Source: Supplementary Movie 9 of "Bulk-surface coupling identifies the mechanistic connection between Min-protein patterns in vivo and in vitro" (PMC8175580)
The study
The authors reconstitute purified E. coli MinD and MinE, with ATP, in laterally wide, flat chambers whose inner walls carry supported lipid bilayers. They vary chamber height (the bulk between the membranes) and compare the protein patterns with a reaction-diffusion model. No cells are present.

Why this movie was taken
To compare the patterns on the top and bottom membranes of the same chamber. Fluorescent MinE (Cy5-labelled fraction) was imaged by spinning disk microscopy at both planes at the same x-y position, less than 0.1 s apart, with 1 µM MinD and 1 µM MinE. Rows: top membrane (orange), bottom membrane (blue), overlay. In the overlay, white means high signal on both membranes and black means low on both. The six columns appear to be chambers of different heights, within 10 to 51 µm; they are unlabelled, and left-to-right increasing height is assumed. Imaging began after about 30 min incubation; frames in this study are generally 30 to 60 s apart, but this movie's interval is not given. No clock or scale bar is visible.

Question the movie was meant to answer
How do the patterns on the two facing membranes relate to each other, and does this depend on chamber height?

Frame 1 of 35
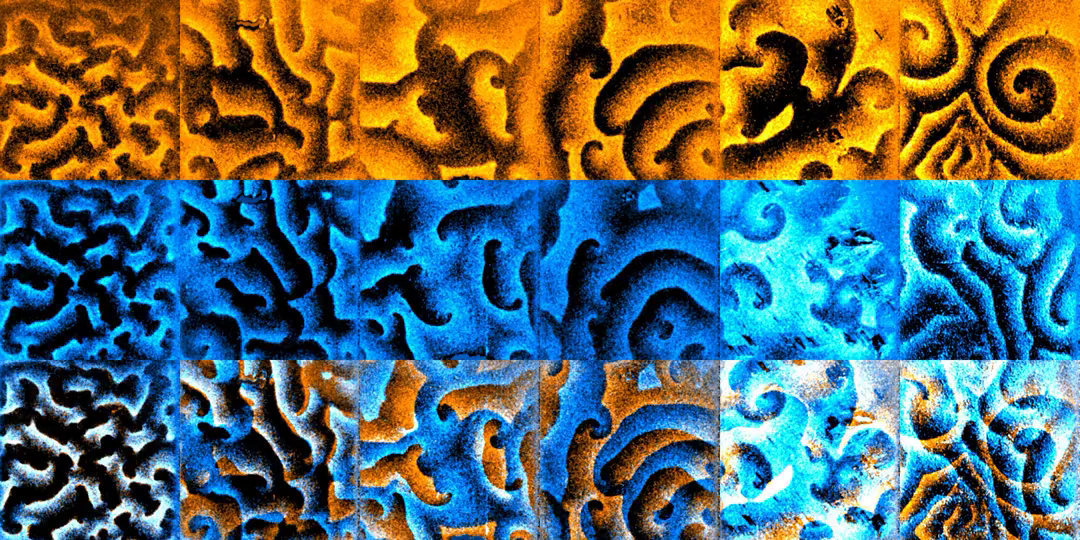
The Min system here is stripped to MinD, MinE, ATP and two facing lipid membranes. In established work, ATP-bound MinD dimerises, inserts its amphipathic helices into the bilayer and recruits more MinD along with MinE. MinE then triggers ATP hydrolysis and both proteins detach, so MinD must exchange ADP for ATP in solution before rebinding. This cycle, with fast bulk and slow membrane diffusion, sustains travelling waves. Because both membranes draw on one bulk reservoir, each can affect the other by depleting or releasing protein. Diffusion across 10 µm should take about a second, but across 50 µm tens of seconds, comparable to a typical Min cycle, so taller chambers should couple the membranes more weakly or with a lag.

After the incubation, MinE is already patterned everywhere. In the presumed shallowest chamber, both membranes carry nearly the same labyrinth of MinE-rich and MinE-poor domains, so they load and empty together. The second chamber matches only partly. In the third and fourth, many regions are MinE-rich on one membrane and poor on the other, suggesting antiphase. In the tallest two, spirals and wavefronts cross without consistent registry, probably reflecting weak coupling, although the fifth's bottom membrane has low contrast and apparent defects. One frame cannot establish lasting phase relations.

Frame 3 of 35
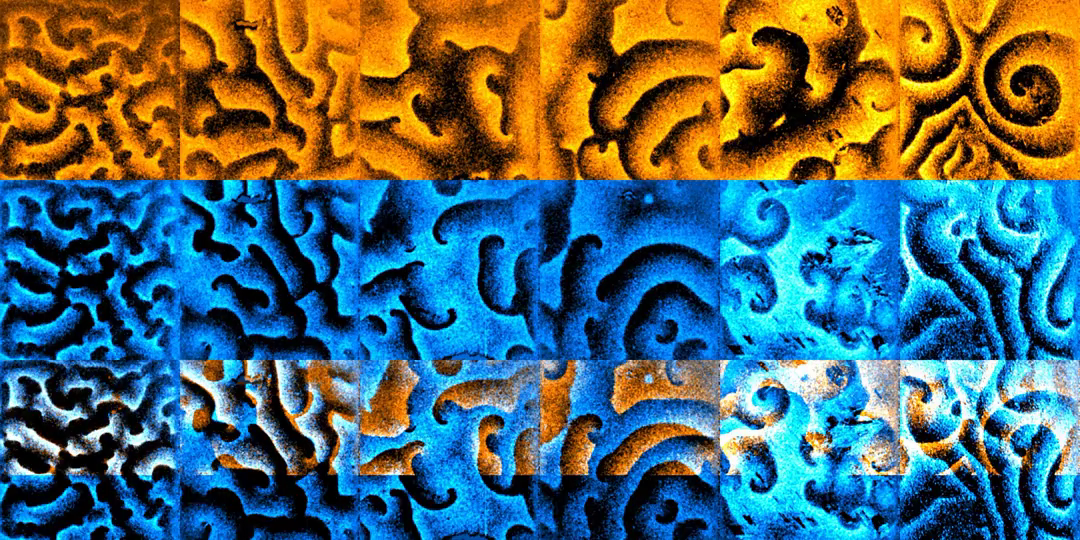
MinE is leaving both membranes along sharp moving edges and building up again gradually behind them. In the third chamber's top membrane, and on the fourth's bottom membrane, MinE-rich islands shrink as these edges close in from around them. Each edge probably marks where MinE-stimulated hydrolysis has used up the local MinD, leaving MinE little to bind. The graded signal behind it fits rebinding from solution. On the fourth chamber's top membrane, two fronts meet and their MinE-poor zones join, probably because neither can advance into membrane the other has just emptied.

All patterns move only a fraction of a wavelength. The shallowest chamber's membranes still match, while the middle two keep extensive regions in opposite states as their fronts advance. That modestly supports real phase relations, but less than a cycle has passed. The lower part of this frame's overlay lacks the top-membrane signal, so its apparent loss of opposition there is not biological.

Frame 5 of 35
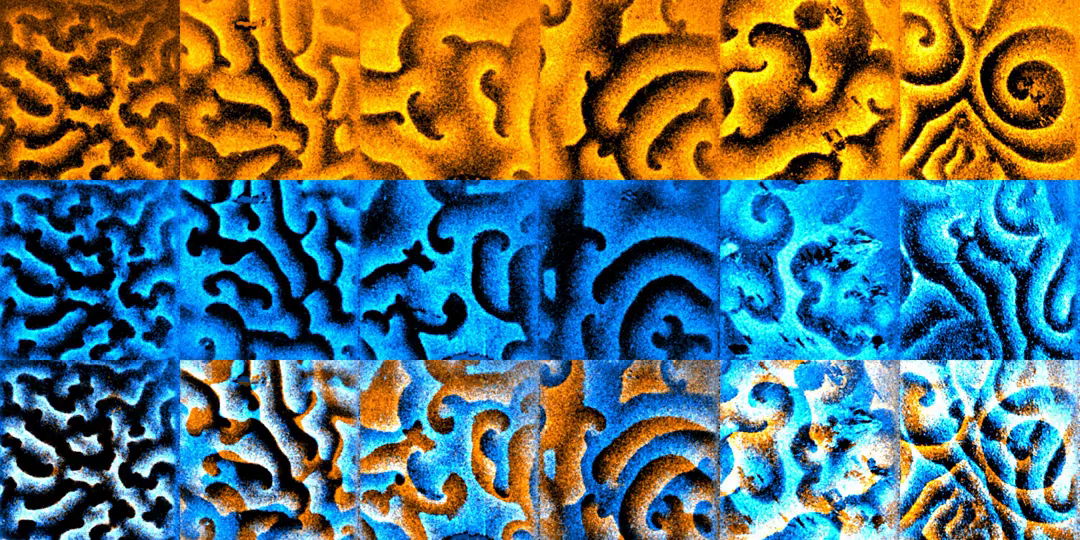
The third chamber's top membrane is reloading: its broad MinE-poor region fills gradually throughout, leaving small depleted hooks at the free ends of the fronts. Because no sharp edge sweeps across, MinE is probably rebinding from solution along with newly attached MinD, as the earlier notes proposed. The facing bottom membrane stays largely MinE-rich there, so the two membranes are not strict mirror images at every moment of the cycle.

Elsewhere on that bottom membrane, depleted zones grow and join into a star-shaped patch opposite MinE-rich top membrane. In the fourth chamber, converging fronts squeeze a bottom-membrane island to a remnant, again consistent with fronts ending where they meet freshly emptied membrane.

With the overlay complete again, the third and fourth chambers have MinE mostly high on one membrane and lower on the other. The shallowest remains matched, the second is mixed, and the tallest two show every combination. This strengthens the case for antiphase at intermediate heights, though the interval is still short of a visible full cycle.

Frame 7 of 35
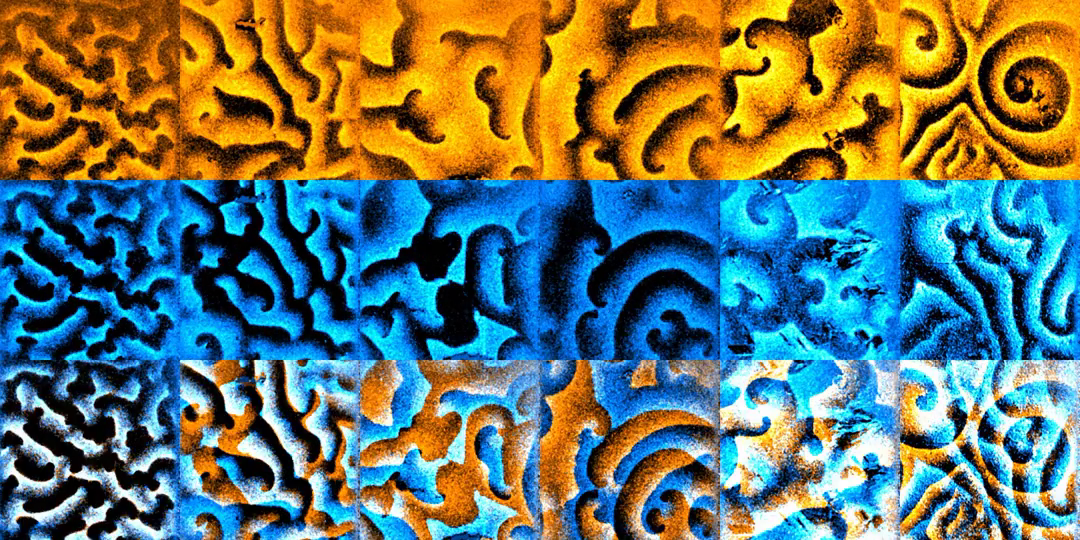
The third chamber's bottom membrane is losing MinE over membrane that the facing top has just reloaded. Its star-shaped patch and a neighbouring hook swell into two large, evenly empty areas that almost meet. The MinE-rich corridor left between them faces MinE-rich top membrane, so the membranes are briefly in phase there, whereas bottom membrane beside the areas stays MinE-rich opposite the top's remaining depleted hook. Here the top passes half-filling about a frame before the bottom passes half-emptying. One explanation is that MinD binding to the top draws down the shared bulk and lets MinE-driven detachment win below, but the order alone cannot prove this, because gradual loading and abrupt emptying would also give it. The patch interiors show little refilling yet, as such competition would predict.

In the fourth chamber, the bottom-membrane island trapped between fronts disappears as the facing top turns more MinE-rich, again keeping the membranes opposed. In the fifth, the bottom's expanding spirals meet a scalloped front and consume the MinE-rich corridor between them while the top reloads, though opposition there is incomplete. The shallowest chamber stays matched, and the tallest shows no consistent registry.

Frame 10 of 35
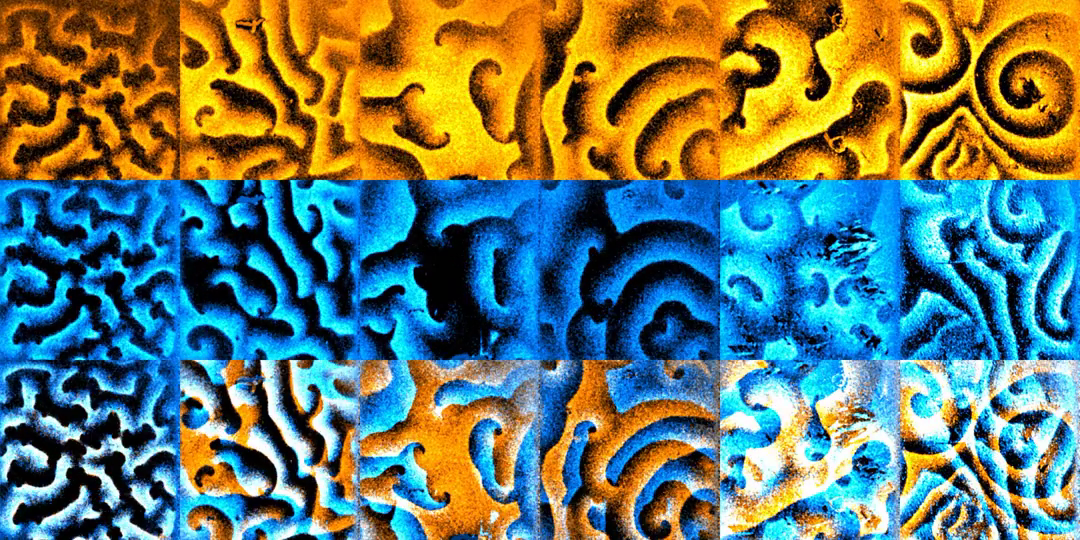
In the third chamber, the bottom membrane finishes emptying its centre while the facing top membrane stays loaded and gains somewhat more MinE. The two empty areas merge around a MinE-rich remnant, which shrinks to a speck and vanishes. That remnant faced MinE-rich membrane, so its loss removes an in-phase patch and leaves a broad opposed region. The emptied interior barely refills, while the bottom membrane opposite the top's depleted crescent stays MinE-rich. Protein released below may be rebinding above, with the loaded top keeping the bulk too depleted for the bottom to reload. Converging fronts alone could close the island, but they would not explain the slow refilling.

The fourth chamber's fronts advance with opposition largely preserved. In the shallowest, the MinE-poor segments rejoin into a new network on both membranes together, so their match survives rearrangement, as tight bulk coupling predicts. The second remains mixed, and the tallest's top spiral keeps turning over unrelated bottom stripes.

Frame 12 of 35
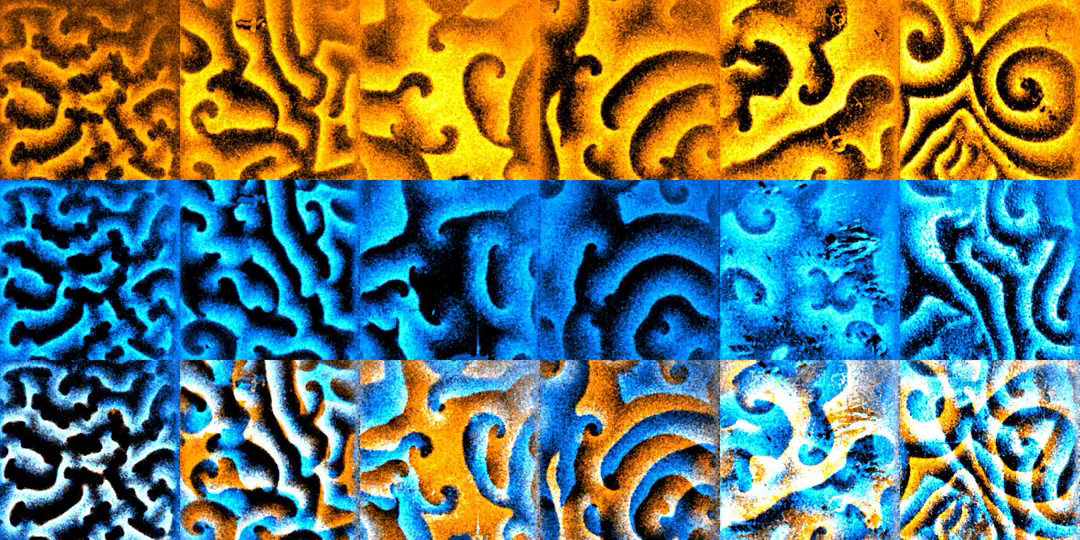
The third chamber's bottom membrane begins to reload its emptied centre, with weak, graded MinE signal spreading inward from the margins beside the hook and crescent. The deepest part stays empty under a top membrane that is still loaded. A loaded top therefore does not block refilling altogether, so the depletion explanation given earlier should be softened from blocking to slowing.

Nearby, the top's depleted crescent and the MinE-rich crescent facing it shift the same way by a similar small amount. The bottom band loses MinE at one edge and gains it at the other. Opposition is thus carried along with the waves, probably by local exchange through the bulk: protein released from one membrane can bind the other.

In the fourth chamber, top-membrane fronts pinch a MinE-rich strip, closing its upper part and leaving a tapering remnant. The shallowest chamber stays matched while its network rearranges. The tallest's spiral turns on over unrelated bottom stripes.

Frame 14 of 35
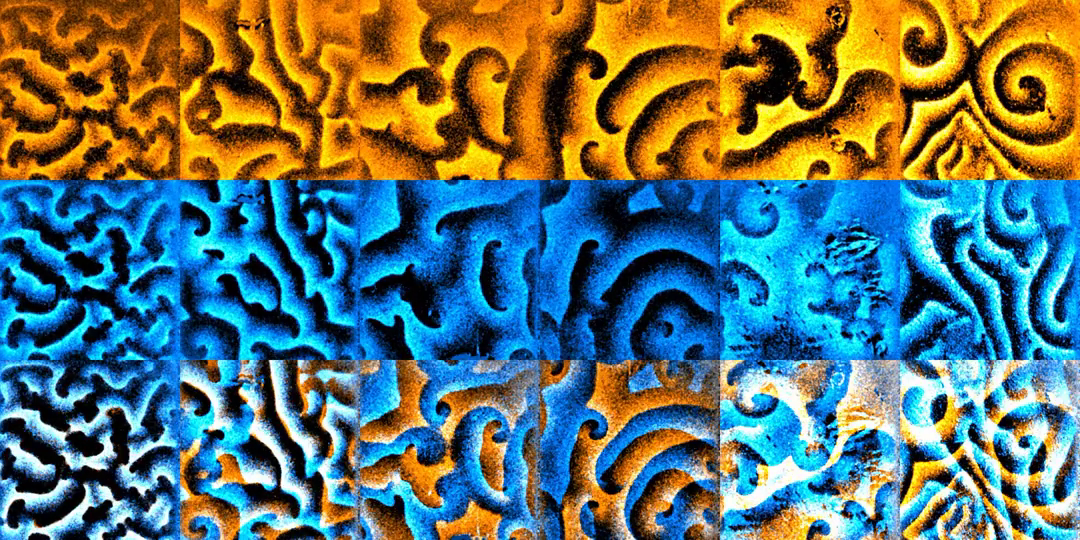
The third chamber's membranes are swapping states at the centre: the top now empties while the bottom reloads. On the top, the two depleted hooks swell, and the lower one meets the crescent, cutting the loaded area into separate islands. Over the same frames, graded MinE signal spreads across most of the facing bottom centre, leaving a shrinking empty remnant opposite a top region that still carries MinE. This reverses the earlier sequence, so opposition now looks like alternation rather than a fixed pattern of unequal membranes.

MinE-stimulated hydrolysis at the top's sharp edges probably releases MinD and MinE into the shared bulk, and the bottom takes them up after nucleotide exchange. Because bottom refilling had begun before the top overhead emptied, some protein probably came sideways through the bulk.

In the fourth chamber, converging fronts eliminate the top's tapering remnant opposite MinE-rich bottom membrane. The shallowest chamber stays matched, while the tallest two still lack consistent registry.

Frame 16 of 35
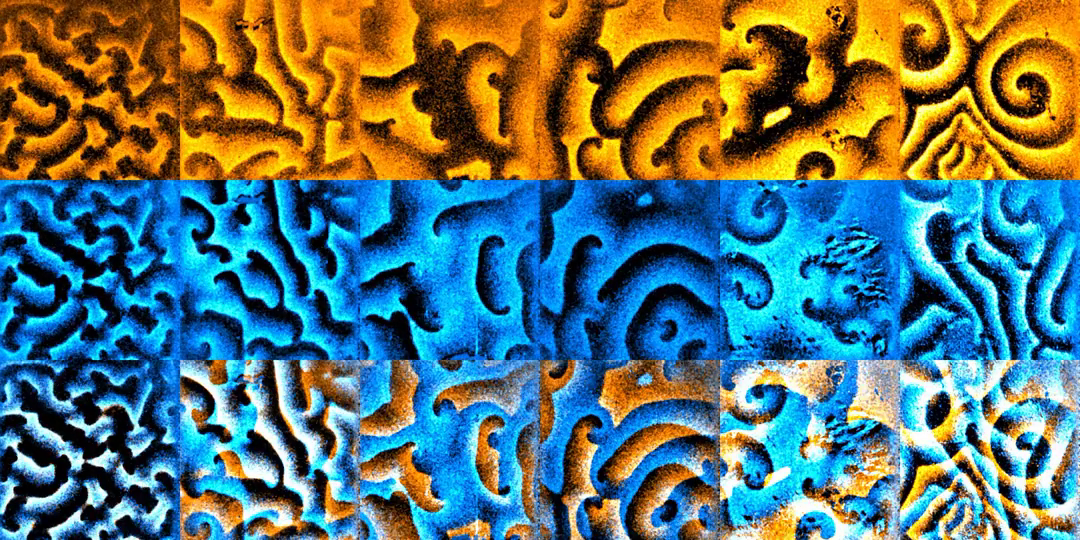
The third chamber has nearly completed a local handover. The top membrane's depleted hooks and crescent merge into one broad MinE-poor area, while the facing bottom centre reloads to strong MinE signal. This reverses their states when the bottom was empty under a loaded top, so the alternation now spans a visible half-cycle. The top's emptied interior barely refills, as the bottom's did earlier. That symmetry supports the idea that whichever membrane is loaded keeps the shared bulk low in binding-ready MinD, slowing its partner. The bottom's surviving empty hook mostly faces a MinE-rich top island, so opposition also holds at the margins.

In the fourth chamber, a bottom-membrane island shrinks to a speck, and two top-membrane fronts join. In the fifth, top fronts cut off a MinE-rich strip and shrink it to a remnant over bottom membrane that is also MinE-rich, so opposition is not enforced there. The shallowest chamber's membranes join their MinE-poor segments into longer bands together, still matched.

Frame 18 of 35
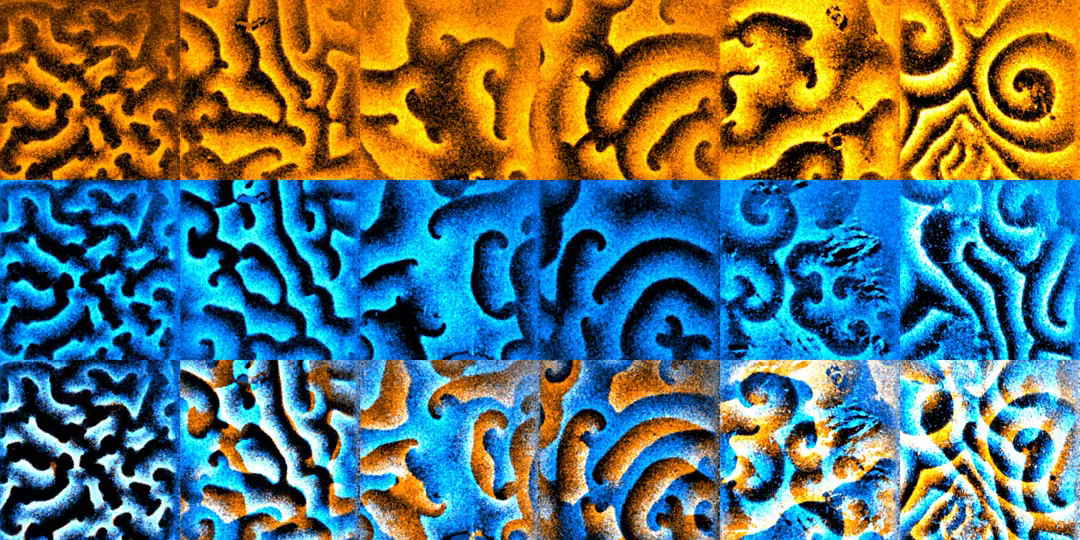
The fifth chamber's top membrane reloads quickly: its last MinE-rich remnant vanishes, and the broad emptied area then fills with graded signal in only two frames. Much of this happens over bottom membrane that is still MinE-rich, so a loaded partner does not hold refilling back here. At equal concentration a taller bulk holds more protein per membrane area, so it is probably depleted less. Meanwhile, bottom-membrane spirals expand and meet, and neighbouring hooks join into one scalloped front, squeezing the MinE-rich corridor between them. Opposition appears in places but could be coincidental.

The third chamber's top centre also begins reloading, but more slowly and still over a loaded bottom. This starts the return half-cycle and again fits slowed rather than blocked rebinding.

In the fourth, the bottom's last speck disappears and its emptied surroundings begin refilling, while small depleted cores inside the curved bands grow and fuse. Opposition there is largely preserved. The shallowest chamber's membranes still rearrange together.

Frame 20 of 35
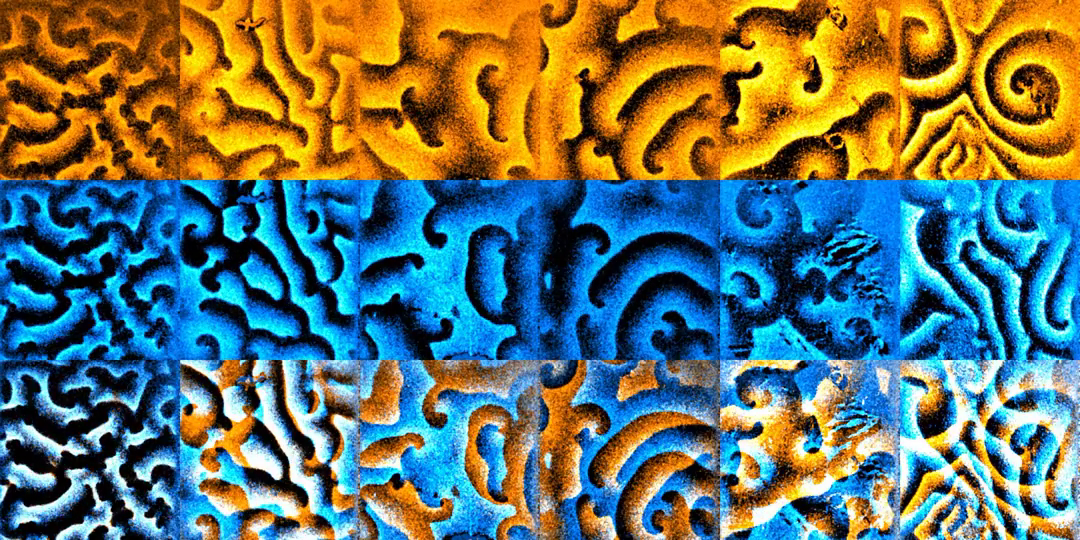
The fifth chamber's bottom membrane now unloads in turn. Its expanding spiral fronts consume the MinE-rich corridor between them, leaving a broad, irregular empty area within two frames, as happened about thirteen frames ago. Most of that area lies under top membrane that is loaded, much of it just reloaded. The main MinE-rich patch left below faces a top region that empties over the same interval. Opposition there is therefore stronger than the coincidental overlap noted before, and the order, top filling first and bottom emptying after, resembles the third chamber's. Protein exchange through the bulk could bias the phases even at this height, but independent waves with similar periods could also cross this way twice.

The third chamber's top centre keeps reloading gradually from its margins, while one depleted hook reaches the older empty area and narrows the MinE-rich neck between them. Nearby, a depleted ring closes further around a bottom-membrane island that faces the top's depleted hook, so local opposition persists.

The fourth chamber remains largely opposed and the shallowest matched. The second stays mixed as bottom-membrane fronts join.

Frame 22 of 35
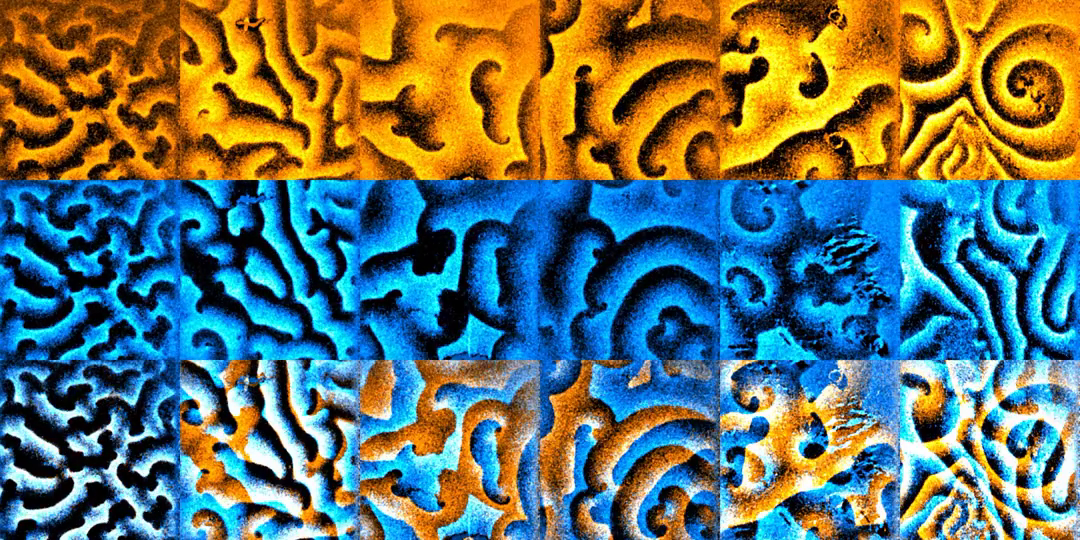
The third chamber is completing the return half of its alternation: the bottom membrane's centre empties again after the facing top has reloaded. The bottom's upper hook swells and joins the neighbouring depleted band, while the lower hook spreads until it meets the edge of the curved band. The top's former empty area shrinks to a small remnant. This centre has emptied, reloaded and begun emptying again, so opposition has persisted through roughly one local cycle. Independent waves with equal periods could also do that; what makes chance unlikely is that so many bands and patches across the field face their opposites. Release from one membrane and rebinding to the other through the shared bulk would explain it.

The ringed bottom-membrane island now shifts sideways: one flank refills as the opposite flank empties, and it moves together with the top's facing hook.

In the fourth chamber, the last MinE-rich speck in the bottom's emptied zone vanishes, that zone begins refilling, and a hook joins the large arc, with opposition largely preserved. The shallowest stays matched, and the tallest still lacks consistent registry.

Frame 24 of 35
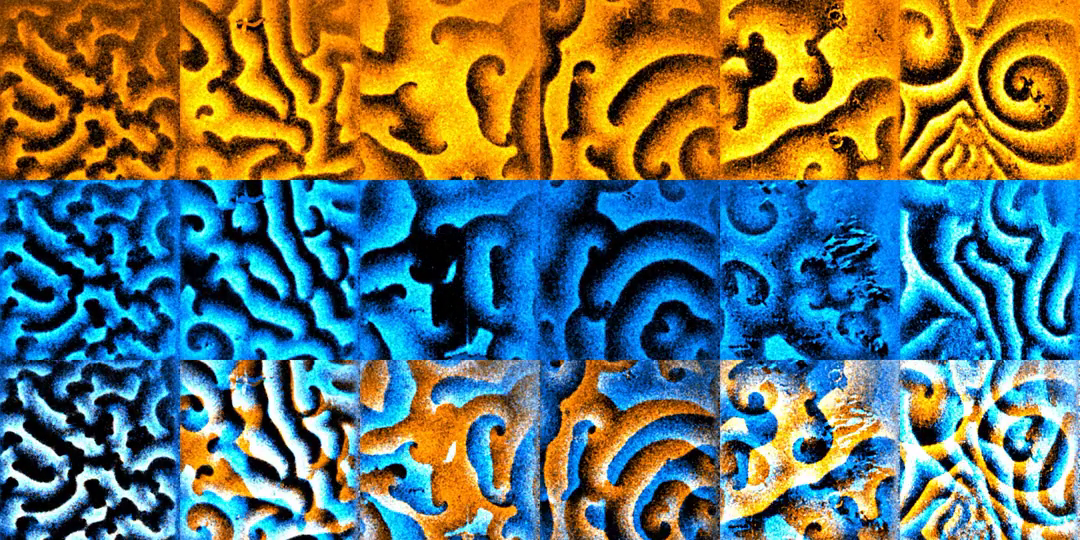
The third chamber's bottom membrane finishes emptying its centre for the second time, again under a loaded top. The upper and lower depleted areas join, and the MinE-rich corridor between them shrinks to a sliver. That sliver faces MinE-rich top membrane, so its loss replaces in-phase patches with opposed ones, as in the previous emptying. Comparable stages lie about fourteen or fifteen frames apart, so this looks like a recurring local cycle. The interiors of the depleted areas stay nearly empty, consistent with the loaded top keeping binding-ready MinD scarce in the bulk. The bottom's MinE-rich band still faces the top's depleted crescent.

In the second chamber, "mixed" is really a patchwork: long parallel bands stay in register while areas beside them are opposed. Probably both phase relations can persist at this height.

The fourth chamber's curved bands advance while largely opposed. In the fifth, the top's depleted patches and hook enlarge, only partly matching MinE-rich bottom membrane. The shallowest stays matched, and the tallest remains out of consistent registry.

